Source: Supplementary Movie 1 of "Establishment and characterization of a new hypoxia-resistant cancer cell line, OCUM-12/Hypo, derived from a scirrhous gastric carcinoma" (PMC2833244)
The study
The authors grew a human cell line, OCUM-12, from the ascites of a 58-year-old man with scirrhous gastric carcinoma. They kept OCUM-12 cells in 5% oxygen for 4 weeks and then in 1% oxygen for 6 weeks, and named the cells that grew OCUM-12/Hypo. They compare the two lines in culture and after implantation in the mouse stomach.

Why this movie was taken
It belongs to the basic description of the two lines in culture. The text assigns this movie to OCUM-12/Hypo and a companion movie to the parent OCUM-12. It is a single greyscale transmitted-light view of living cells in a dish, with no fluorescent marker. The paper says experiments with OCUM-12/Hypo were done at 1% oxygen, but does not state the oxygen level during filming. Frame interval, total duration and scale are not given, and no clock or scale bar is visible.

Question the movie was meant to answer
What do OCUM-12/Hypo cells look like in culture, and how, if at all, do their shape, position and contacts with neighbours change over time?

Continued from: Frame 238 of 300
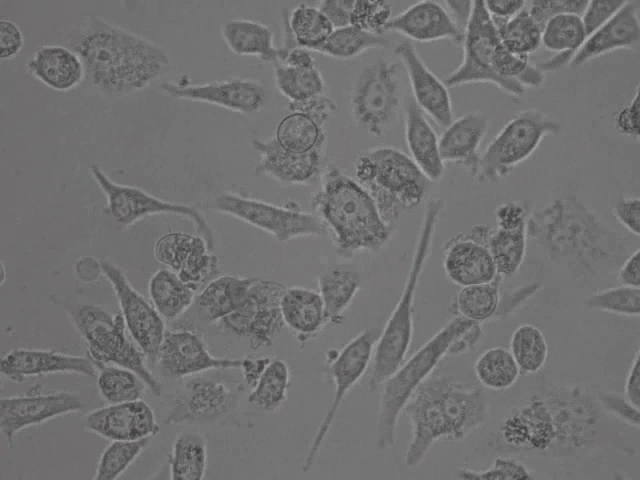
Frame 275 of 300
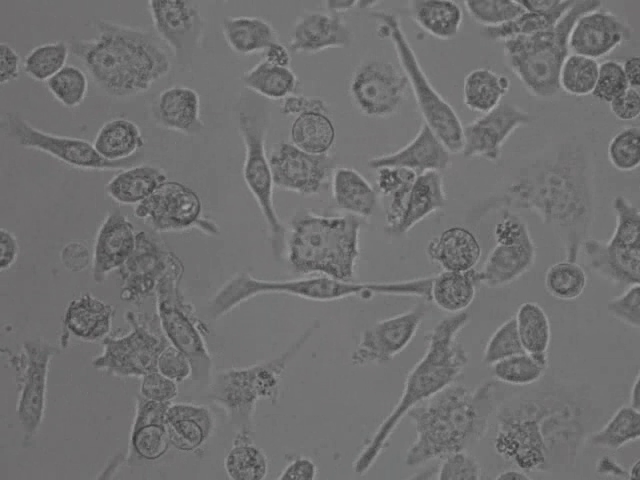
The cells keep dividing while they migrate, and two rounded cells give rise to smaller pairs. In the right-hand round pair, the lower-left member is replaced midway by two touching cells that soon become angular, so rounding there preceded mitosis. Later, the round cell beside the large flat cell at upper left does the same, but its daughters stay side by side through the rest of the interval, so not every division ends in scattering. Neither shows chromosomes clearly.

Polarised stretching continues. A compact cell below the centre extends into a very long spindle with a fan-shaped front, its other end reaching a stationary round cell. The tall spindle crawls downward and leaves a thread that fades, as expected from rear retraction.

Crawling cells pull both the ballooned remains and the flattened vesicle-filled mass upward, so traction still transports debris. The remains finish as a rounded, vacuole-bearing body against a neighbour. At lower left, sharply outlined bodies lie over or inside two cells; vacuoles, overlap and engulfment all fit, so uptake remains unproven.

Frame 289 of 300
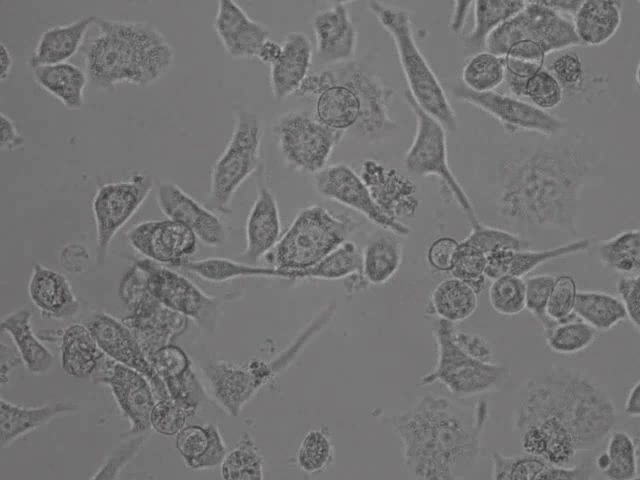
Several cells now appear to die, and their remains balloon while neighbours keep crawling. The granular round cell above the long spindle's stationary partner breaks into knobs early, then a pale, sharply rimmed sphere separates from them. This fits apoptotic blebbing followed by membrane swelling, though no death marker confirms it. Beside the central group, the angular cell next to a granular clump also becomes a grape-like cluster that never re-spreads. In the upper-right group, a round cell loses its granular interior and ends as a clear ring over a spread neighbour. Such balloons could explain the sharply outlined bodies seen over or inside cells, but uptake is still not shown.

Living cells keep remodelling around the remains. The very long spindle releases its round partner late, as another spindle crawls up past its tip and then compacts into an oval. Above the ballooned remains, an angular cell stretches toward them, then draws its body back along a thin process that stays attached, probably at a surviving adhesion.

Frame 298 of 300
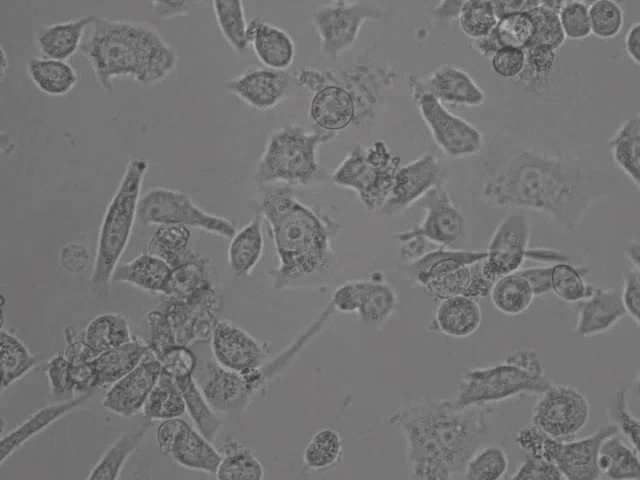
The cells are still dividing and crawling at the end. In the upper-right group, a round cell widens into a two-lobed body and then gives way to two smaller touching round cells, fitting cytokinesis. At lower right, the broad flat cell beside a granular clump draws up abruptly into a large round body. It is probably entering mitosis, but has not divided.

The spindle above the right-hand group crawls to the grape-like remains. Its long rear process stays anchored, thins and then disappears, as expected if rear adhesions outlast the body's advance. It and the cell opposite now flank the remains, which spread across both; sticky contact and traction are clear, uptake is not.

The very long spindle pulls in its rear and compacts around its advancing end. Its former round partner stays round and in place. The other spindle, which had compacted to an oval beside its tip, becomes tapered and then branched, so that cell's rounding was reversible. At lower left, cells pack more closely around the debris and clear balloon, but they still overlap irregularly rather than forming an epithelial sheet.

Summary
These carcinoma cells behave as single, adherent, migratory cells that repeatedly change shape. Front protrusion and adhesion probably stretch them into spindles or fans, and myosin tension shortens them when rear or tip adhesions fail. From the first images cells crawl, trail tails and swap neighbours; by frame 23 they convert between round and spread in both directions. Cells pull a vesicle-filled mass into the central group by frame 71, and the group disperses by frame 94. One cell breaks into knobs by frame 122, resembling apoptosis; a second, the long spindle at left, collapses at frames 205–215 and balloons by 238, and more follow by 289. Probable divisions are seen from frames 154–157 onward; the best evidence is at 167–176, when a round cell with a bar-like midzone is replaced by two smaller cells. Others follow through frame 298. Many daughters re-spread and separate, but one pair made at frame 266 stays together to the end. Late crowding around debris at lower left produces irregular overlap, not a sheet. The 300 frames hold about 100 distinct images, each held for about three frames. The interval between images is unknown, so speeds and cycle times cannot be derived.

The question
OCUM-12/Hypo cells are a mixture of spindle, fan-shaped, angular, broad flat and round cells, and individuals move between these forms. Most travel, while a few flat cells stay nearly fixed. Contacts are patchy and usually temporary. The pair that travelled together at frames 37–43 included a round body that does not spread, so it is weak evidence for lasting adhesion between living cells. Frames 1, 37, 122, 215 and 298 show the range of shapes, and frames 17–28, 71–94 and 205–238 the changes. The companion movie of parent OCUM-12 looks very different: mostly round or polygonal cells in tight groups that share borders, with daughters staying in place. Image-to-image similarity stays much higher there (median texture correlation 0.97 per image step and 0.87 over ten, against 0.64 and 0.21 here). The parent cells also multiply during their movie, so a shorter recording alone is unlikely to explain this, but intervals and oxygen levels are unstated and each line has one field. In other work, 24 h at 1% oxygen made OCUM-12 cells polygonal or spindle-shaped through TGFβ signalling (PMC3656884). The Hypo appearance fits that, but neither a heritable change from selection nor molecular epithelial–mesenchymal transition is shown here.

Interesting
First, rounding has several outcomes: re-spreading (frames 17–37), division (145–157, 170–184, 199–215, 238–266) or apparent death (94–122, 205–238, 275–289). A pale round body followed image by image from frame 7 never spreads, yet is handed between neighbours. Some living cells may switch between adhesive and weakly adhesive migration. I am confident of the different outcomes, less so of the mechanism. Chromatin, F-actin and caspase reporters, with myosin or ROCK inhibition, would separate them.

Second, living cells drag, gather and carry remains (frames 52–71, 85–178, 275). Transport is convincing; uptake is not. One carrier, the spindle that handled the first remains, later collapsed itself; one case cannot link the two. The sharply outlined bodies at lower left could be engulfed corpses, vacuoles or overlap. Labelled dying cells, a pH-sensitive dye and confocal sections would distinguish these.

Third, some very flat cells hardly move while neighbours crawl past. The upper-left one keeps its nucleus in nearly the same place from about frame 74 to 298 without dividing, and a flat cell at lower right shows what look like two nuclei from about frame 215. They could be senescent, polyploid or simply strongly adherent. Their immobility is clear, the cause a guess. DNA content, senescence markers, focal-adhesion staining and lineage tracking would test it.

